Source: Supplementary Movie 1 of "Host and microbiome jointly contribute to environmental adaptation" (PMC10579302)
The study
The authors put a genetically diverse C. elegans population (derived from 16 inter-crossed natural isolates), with a starting mix of 43 bacterial strains from the natural worm microbiome, into non-sterile boxes of compost soil and chopped, decomposing fruits and vegetables. Plant material was added regularly. They then test what host and microbes each contribute to adaptation to this environment.

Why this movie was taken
It is part of the basic description of the compost system. It shows a sample from the upper compost layer at day 244 of the mesocosm experiment. No fluorescent marker or colour reporter is described; the orange and dark tones are not stated to report anything. There is a single view, with a round bright field and dark surroundings visible in the last frame; framing and magnification differ between first and last frames. Which box was sampled, the frame interval and the scale are not given; no clock or scale bar is visible in the supplied frames.

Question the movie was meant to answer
What is the state of the worm population in the upper compost layer at this time point: are worms present, roughly how many, and are they active?

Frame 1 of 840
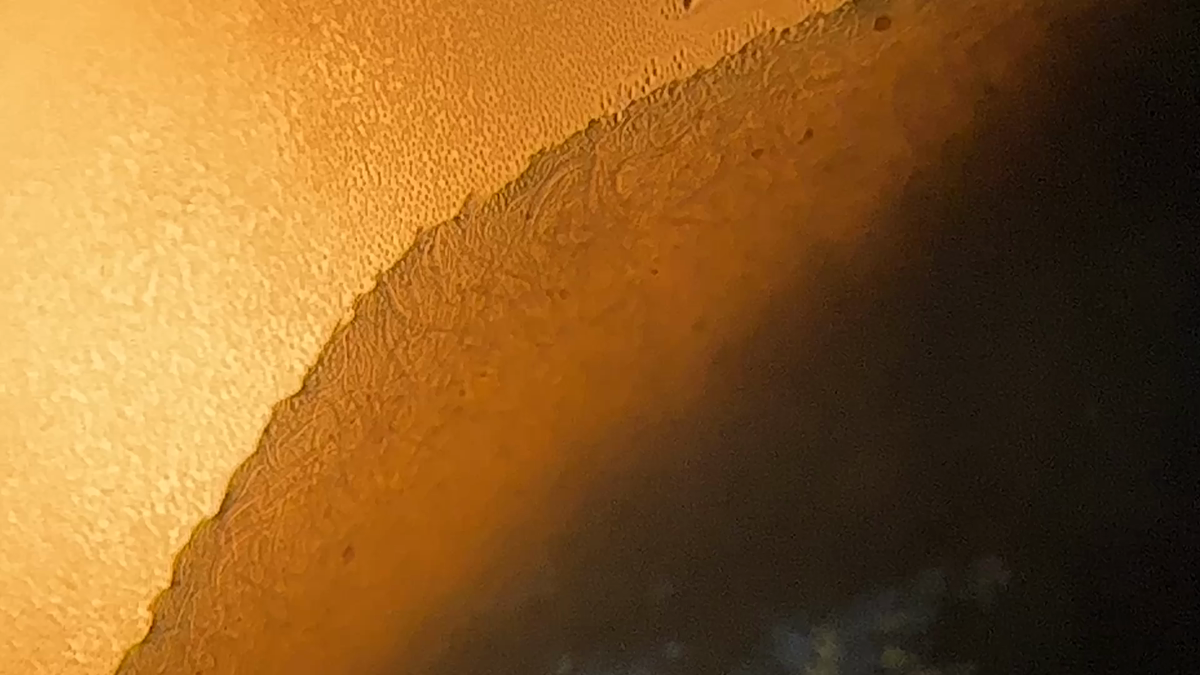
The system is a living compost community in which nematodes graze on bacteria that decompose plant matter. *C. elegans* feeds by pumping microbes through its pharynx, and moves by alternately contracting its dorsal and ventral body-wall muscles against a pressurised body, pushing through thin water films. In laboratory culture, hermaphrodites self-fertilise and can produce a few hundred offspring within days, so fresh plant material can fuel population booms; crowding and food shortage divert larvae into stress-resistant dauers. The mesocosm asks how host genetics and microbes together contribute to adaptation, and this sample tests whether worms are still abundant and active after 244 days.

Worms appear to be present at very high density. Slender, gently curved bodies lie side by side and across one another in a continuous mat along the irregular margin of the material, probably hundreds of them, though overlap prevents a count. The mat probably sits in a moist film, where surface tension would hold the bodies together; many wild isolates also aggregate actively. The granular area beyond the margin may be condensation droplets rather than animals. One still cannot show movement, and shape alone cannot establish species, stage or sex, since non-sterile compost could admit other nematodes.

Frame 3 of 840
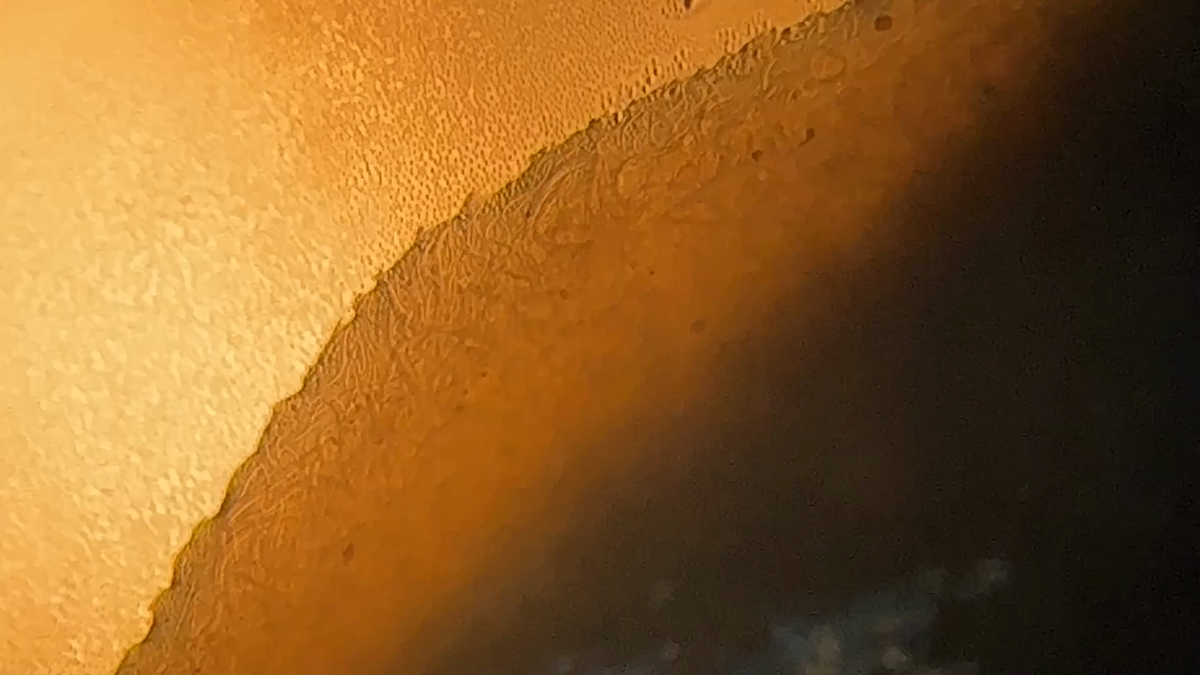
The crowded worms hold almost the same overall arrangement over these two frame steps, but they already give a first hint of activity. Along the margin, most bundles lie where they did before, and the mat is not visibly spreading, breaking up or flowing as a whole. The granules outside the edge shift together by the same tiny amount, as a slight nudge of the view would produce. Body outlines inside the edge instead shift by different amounts, up to a fraction of a body width, and their match to the earlier frame falls further than that of the granules. Individuals bending or sliding past one another would do this; compression probably adds some of the change, and no single worm can be followed from one position to another.

The small displacement does not mean the worms are sluggish. In laboratory studies, *C. elegans* takes roughly one to two seconds per crawling undulation and about half a second per swimming stroke. If this was filmed at ordinary video rate, which is not stated, even vigorous animals would barely shift, and packed neighbours would probably restrict them further.

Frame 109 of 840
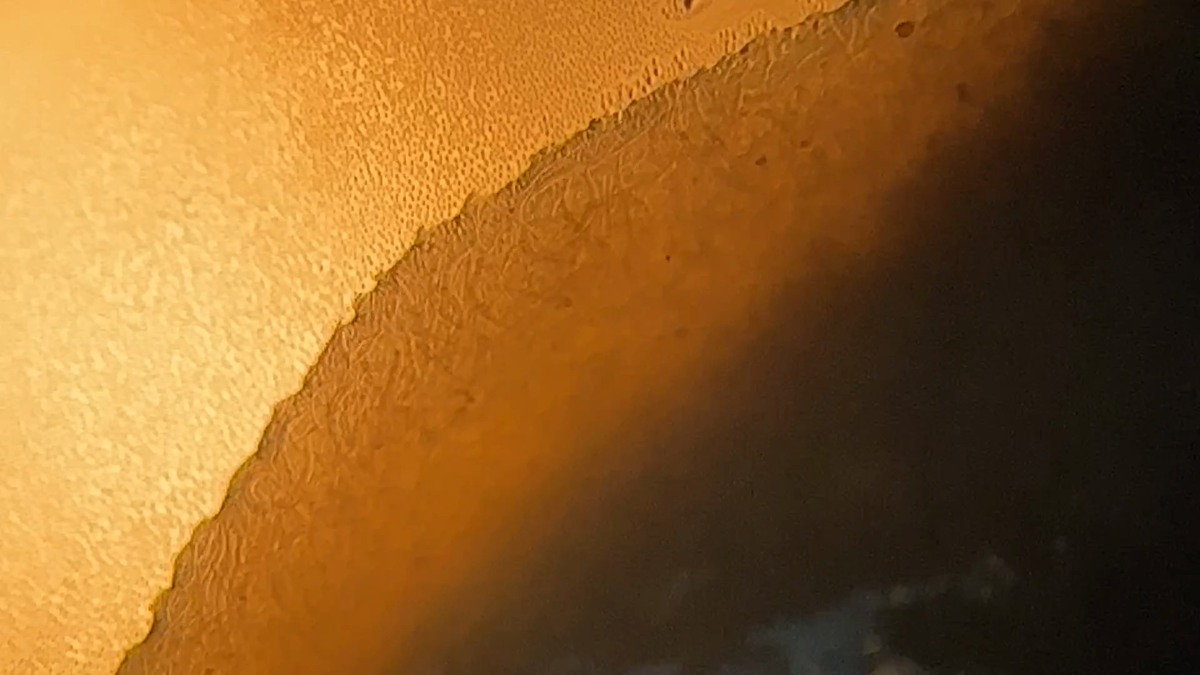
Many worms in the mat are alive and active: body outlines are now rearranged along much of the margin, and the curved bundles in the crowded central stretch keep dissolving and re-forming with different bends and crossings. The margin itself and the granules beyond it stay in place, so a shift of the whole sample cannot explain this. Those fixed granules also strengthen the reading that they are droplets rather than animals.

Small dark particles among the worms shift by different amounts and in different directions, one of them wavering back and forth. That fits jostling by many bodies, each driven by its own body-wall muscles, better than a single current, although local fluid stirring probably contributes. The worms churn without the mat advancing, perhaps because surface tension at the film's edge confines them. Activity on this scale argues against a mostly dead population, but dauers can also move when disturbed, so it does not reveal whether these animals are feeding or reproducing.

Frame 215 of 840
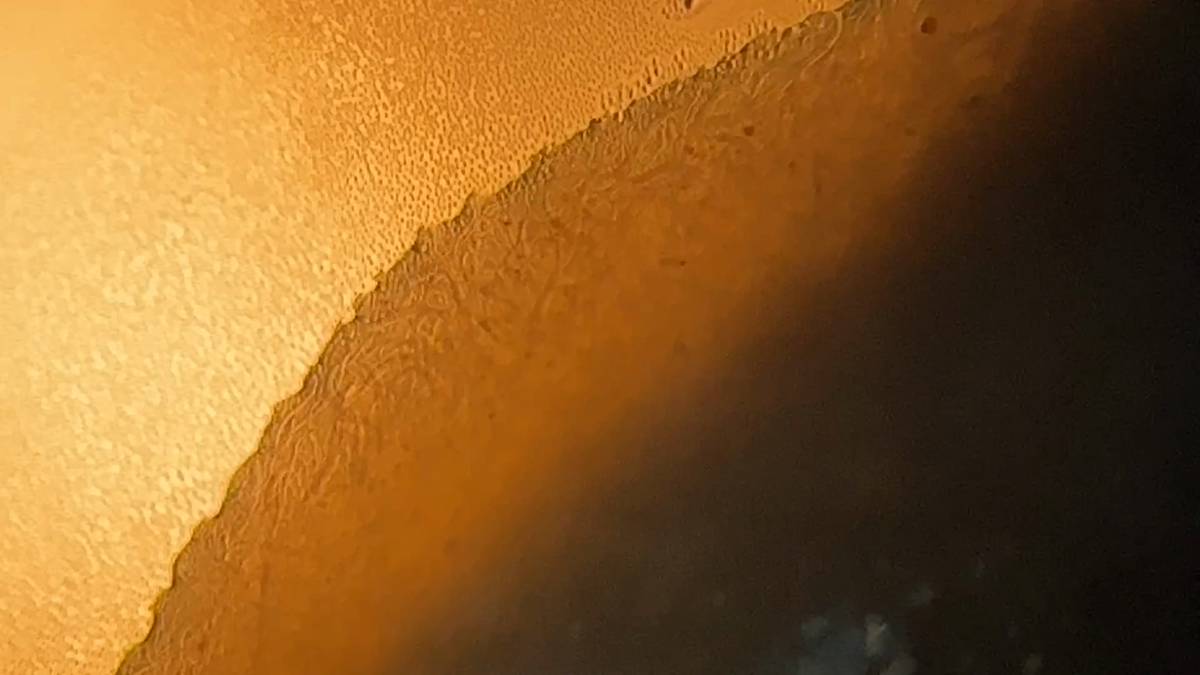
The worms keep rearranging throughout this interval with no sign of settling, so the movement is sustained rather than a brief twitch. Along the central stretch of the margin, neighbouring bodies line up in parallel bundles, lose that order, and by now form nested arcs, while a strongly curved body shows at the far upper end. The margin still holds its shape.

Each worm is probably driving its own bends, with alignment arising because long, flexible bodies collide and slide along one another. In laboratory studies, crowded *C. elegans* can synchronise their undulations through such contact, but no travelling wave or lasting common direction is evident here. Dark particles also drift differently, one slowly along the mat and another toward its margin, which again argues against a single current.

Bodies look sparser away from the margin, but blur and shadow could hide many, so the visible band probably underestimates the population.

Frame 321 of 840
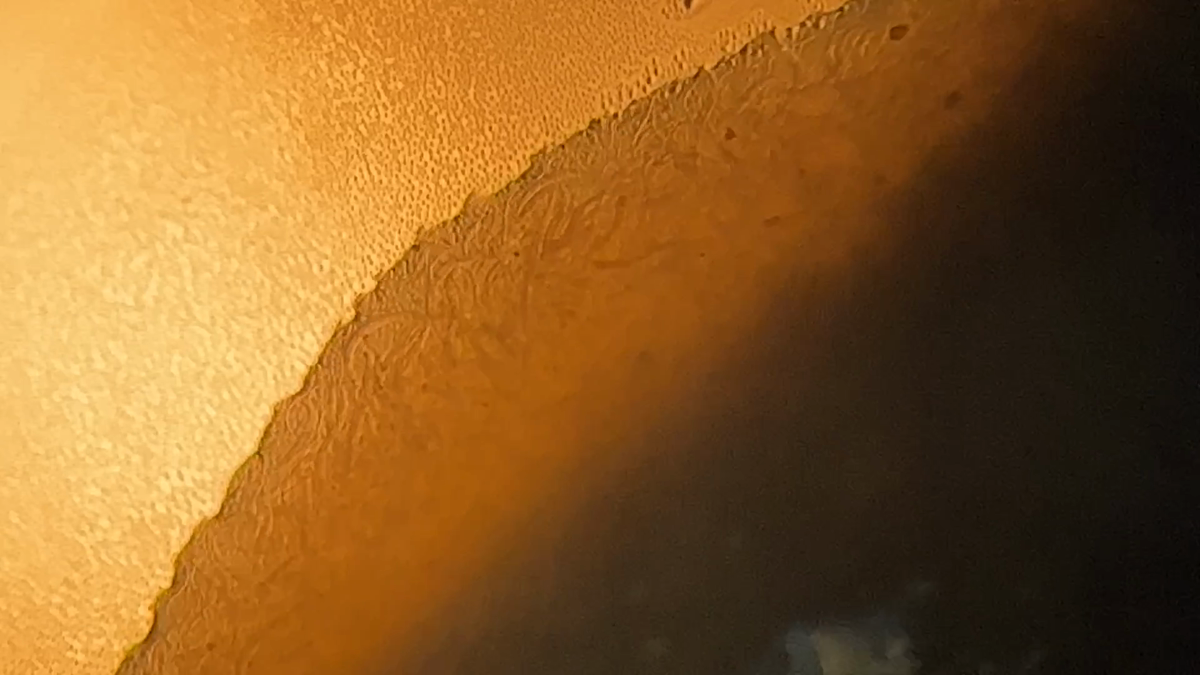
The worms keep churning at a similar pace, so their activity shows no visible fatigue or settling. Along the central stretch, the nested arcs first open into long strands running beside the margin, break into a tangle, and by now form a broad fan curving inward from the edge. No arrangement lasts, which fits animals repeatedly bending past one another rather than a stable cluster.

A few bodies in that fan look longer and broader than their slender neighbours. They could be adults among larvae, which would hint at recent reproduction, but several aligned worms could merge into one apparent outline, so a mixed-age population remains a guess.

Near the far upper end, one large dark particle wavers around its place at first and then drifts mainly along the mat toward its lower end, coming only slightly nearer the margin. The margin itself stays fixed, so this is movement within the mat, probably from local pushing or stirred fluid. The worms remain crowded against this edge, with no net dispersal visible.

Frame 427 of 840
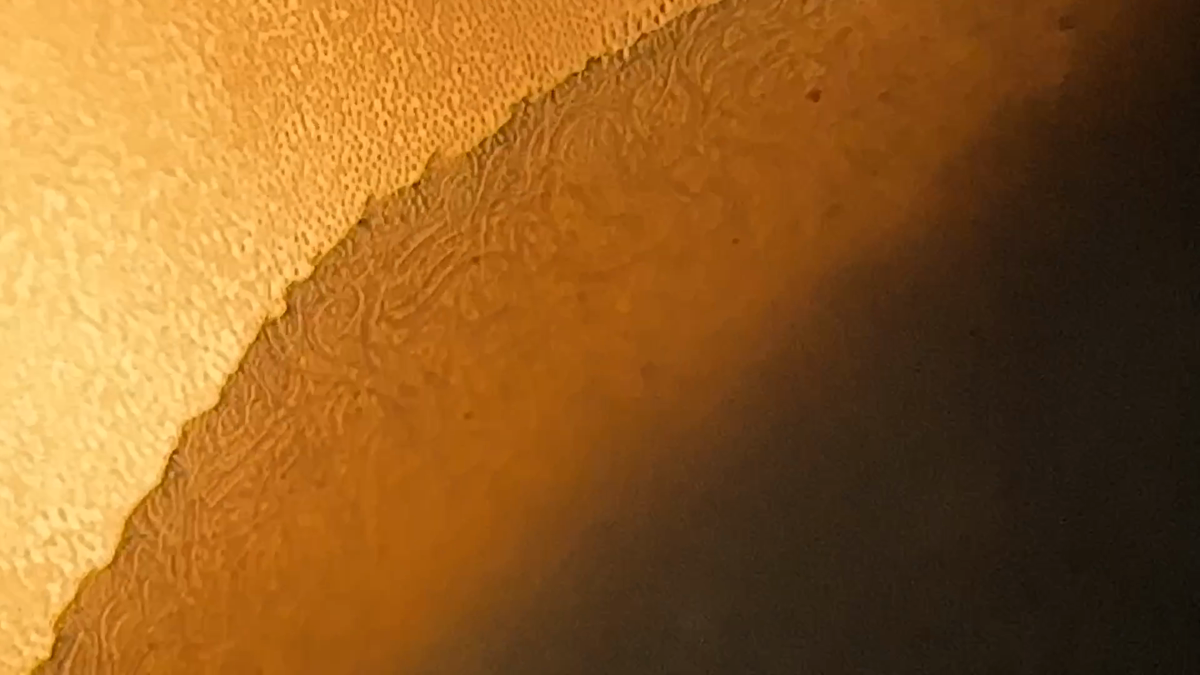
The worms stay vigorously active, and alignment among them is still short-lived. The broad fan in the central stretch first tightens into an arch, then straightens into long, wavy strands beside the margin, breaks into a tangle, and has now given way to new parallel bundles next to tightly curved bodies. Neighbours probably line up when their bending bodies slide together, then lose that order as each keeps pushing on its own. Different bundles point in different directions at the same time, which again argues against one current sweeping them along.

The broad outlines in the fan do not persist as distinct large animals as it rearranges, which weakens my earlier guess that they were adults among larvae.

The margin's displacement late in this interval comes from the view enlarging by a little over a quarter: its notches and the granules beyond it spread apart in proportion, so the mat has not spread and the worms have not grown. In this closer view, slender bodies can be made out farther inward from the edge, supporting the idea that the obvious marginal band underestimates the population.

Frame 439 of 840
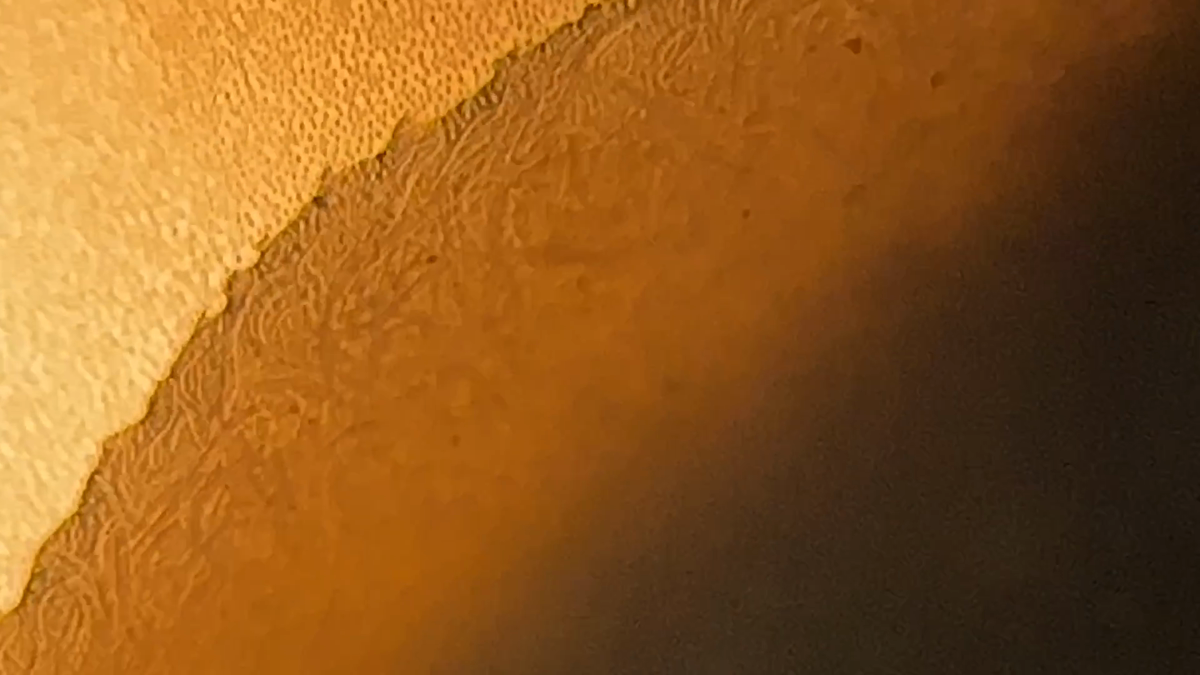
The worms bend and slide fast enough to replace local bundles within these 12 frames. In the central stretch, the nested parallel bodies present at the start loosen into a crossing tangle. Farther down the margin, an oblique parallel bundle gives way to strands that splay and cross near the edge, and tightly curved bodies lie at the lower end. Neighbouring stretches change differently, which again fits many animals pushing on their own. If this is ordinary video rate, 12 frames would last under half a second, close to one swimming stroke in laboratory studies; faster turnover than crawling would suggest swimming-like bending in liquid or a sped-up movie, but the frame interval is unknown.

The image is also being enlarged: margin notches spread apart in proportion, so the worms have not grown and the mat has not advanced. Allowing for that, dark particles still shift by different amounts, so stirring within the mat is real.

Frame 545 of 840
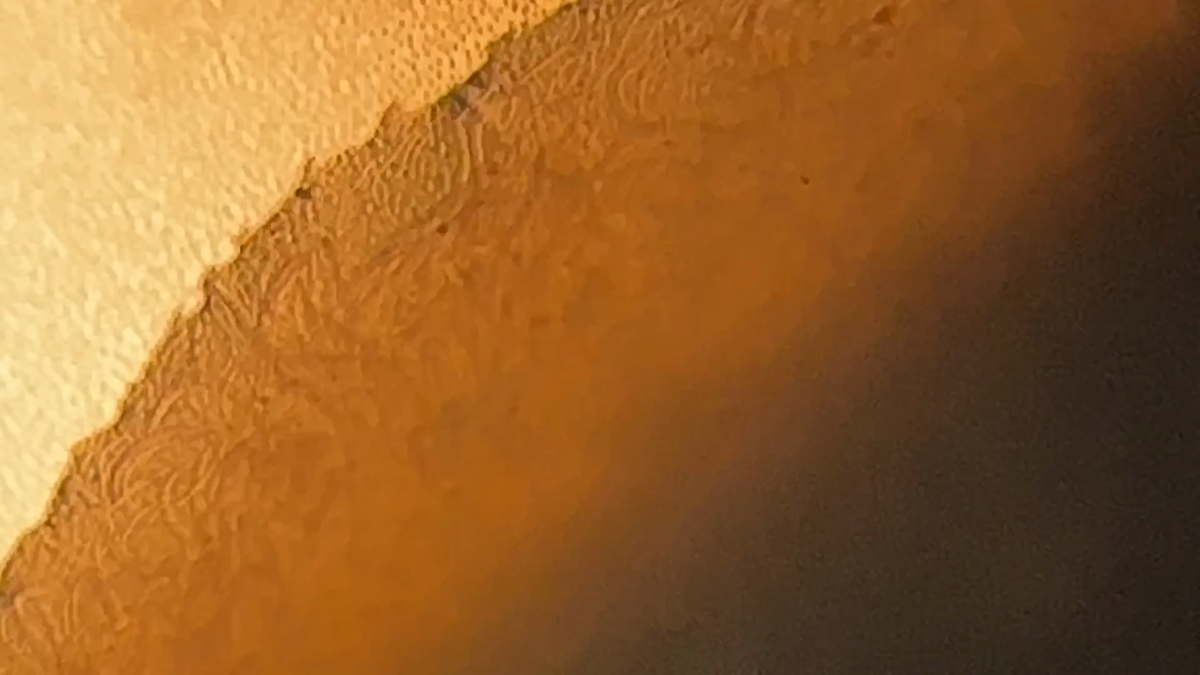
The worms are still vigorously active, but alignment now seems to recur at one place. Below the mid-margin, oblique strands give way to a fan of nested arcs about halfway through the interval. The fan tightens into a loop, then loosens and flattens, yet curved, roughly parallel bodies remain there at the end. The individual arcs change, so animals are probably replacing or sliding past one another. The local bulge in the film's edge may turn bodies pushing against it, although chance alignment could look the same. Higher up, long oblique strands next to a notch gather and then give way to a short, curved bundle, so most order remains brief.

Two dark particles away from the margin do not travel together. The deeper one drifts mostly toward the upper end, farther than the slight enlargement explains. The one nearer the crowded band first moves the opposite way and then returns past its starting point, while a third caught at the edge stays put. A slow flow stirred by the worms may carry the deeper particle, but the back-and-forth path of its neighbour fits local jostling better, so there is still no sign of one shared current.

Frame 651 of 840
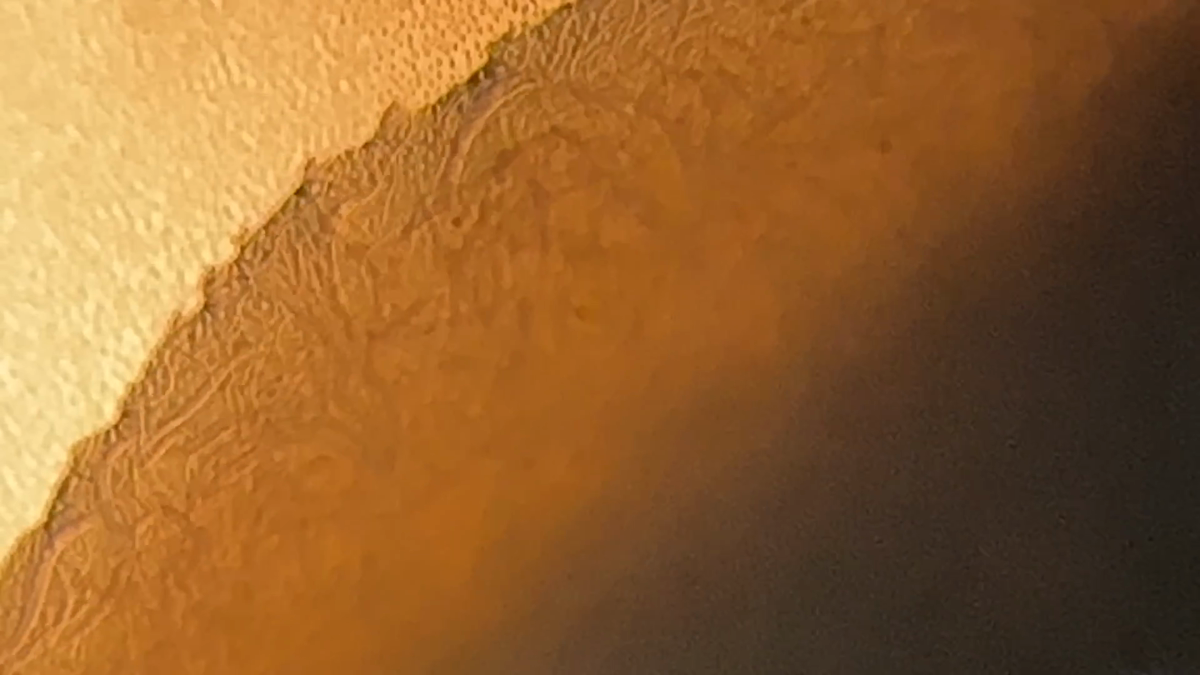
The worms are still bending vigorously, and neighbouring groups take up sharply different orientations. Near the upper notch, a short bundle stretches into long strands beside the margin, then bends into an arch. Just below, slender bodies gather into a comb pointing roughly toward the edge and then partly tangle. One current would hardly produce both patterns side by side, so local pushing and sliding remain the better explanation.

The long strands recur near the notch through most of the interval, outlasting many earlier bundles. They could be one large worm, perhaps an adult, or several worms aligned end to end; no head or tail can be resolved.

Lower down, the recurring arcs have given way to long oblique strands, which weakens my idea that the edge's bulge keeps turning bodies there. A dark particle near the notch wanders back and forth with little net travel, while the margin stays fixed: the worms churn without visibly dispersing.

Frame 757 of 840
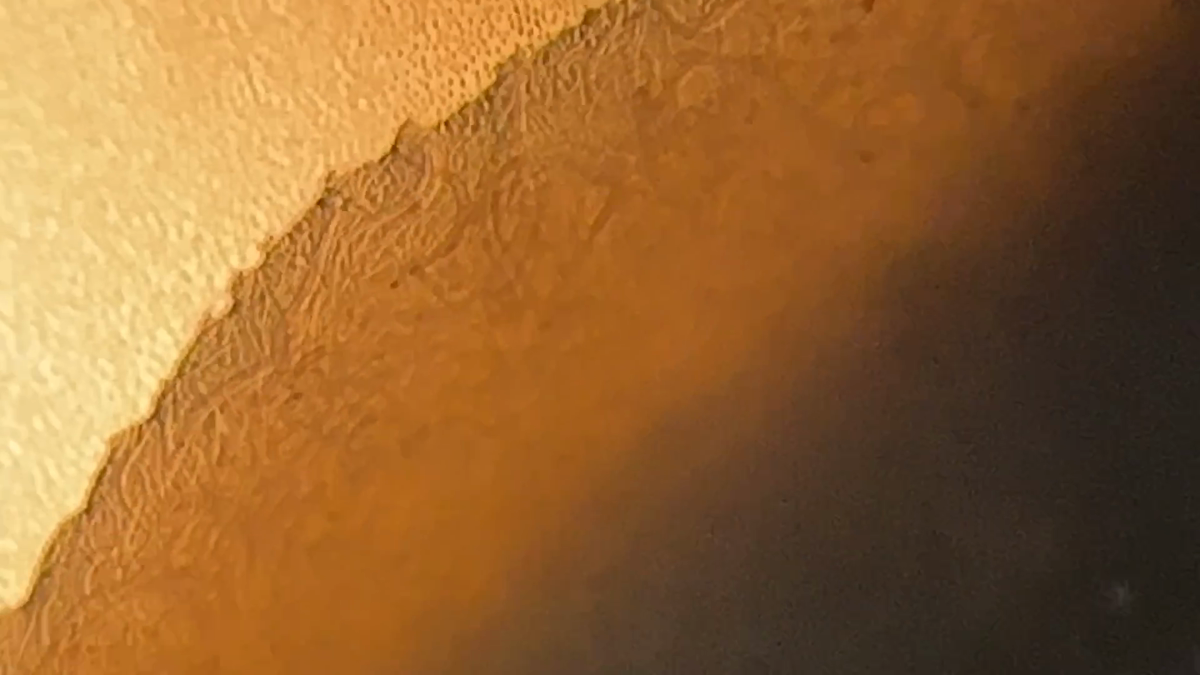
The worms remain vigorously active, and lower down the margin a few long strands stand out against shorter neighbours for much of this interval. An oblique bundle there breaks up, then an S-shaped strand forms beside the edge, straightens into long lines crossing slender bodies, and bends into nested arches before dissolving into a tangle. These could be one or a few larger worms, probably adults, which strengthens that possibility modestly; several worms sliding into line would look similar, and none can be followed end to end.

Just below the upper notches, the comb tangles and is replaced by nested curves and a long parallel bundle. A dark particle inward from there drifts fairly steadily along the mat, while another beside a notch holds its place through most of the interval. A slow local flow stirred by the worms, or persistent pushing, could carry the first while the edge pins the second.

The late shift of the margin is a change of view with slight shrinkage, so the mat has not retreated.

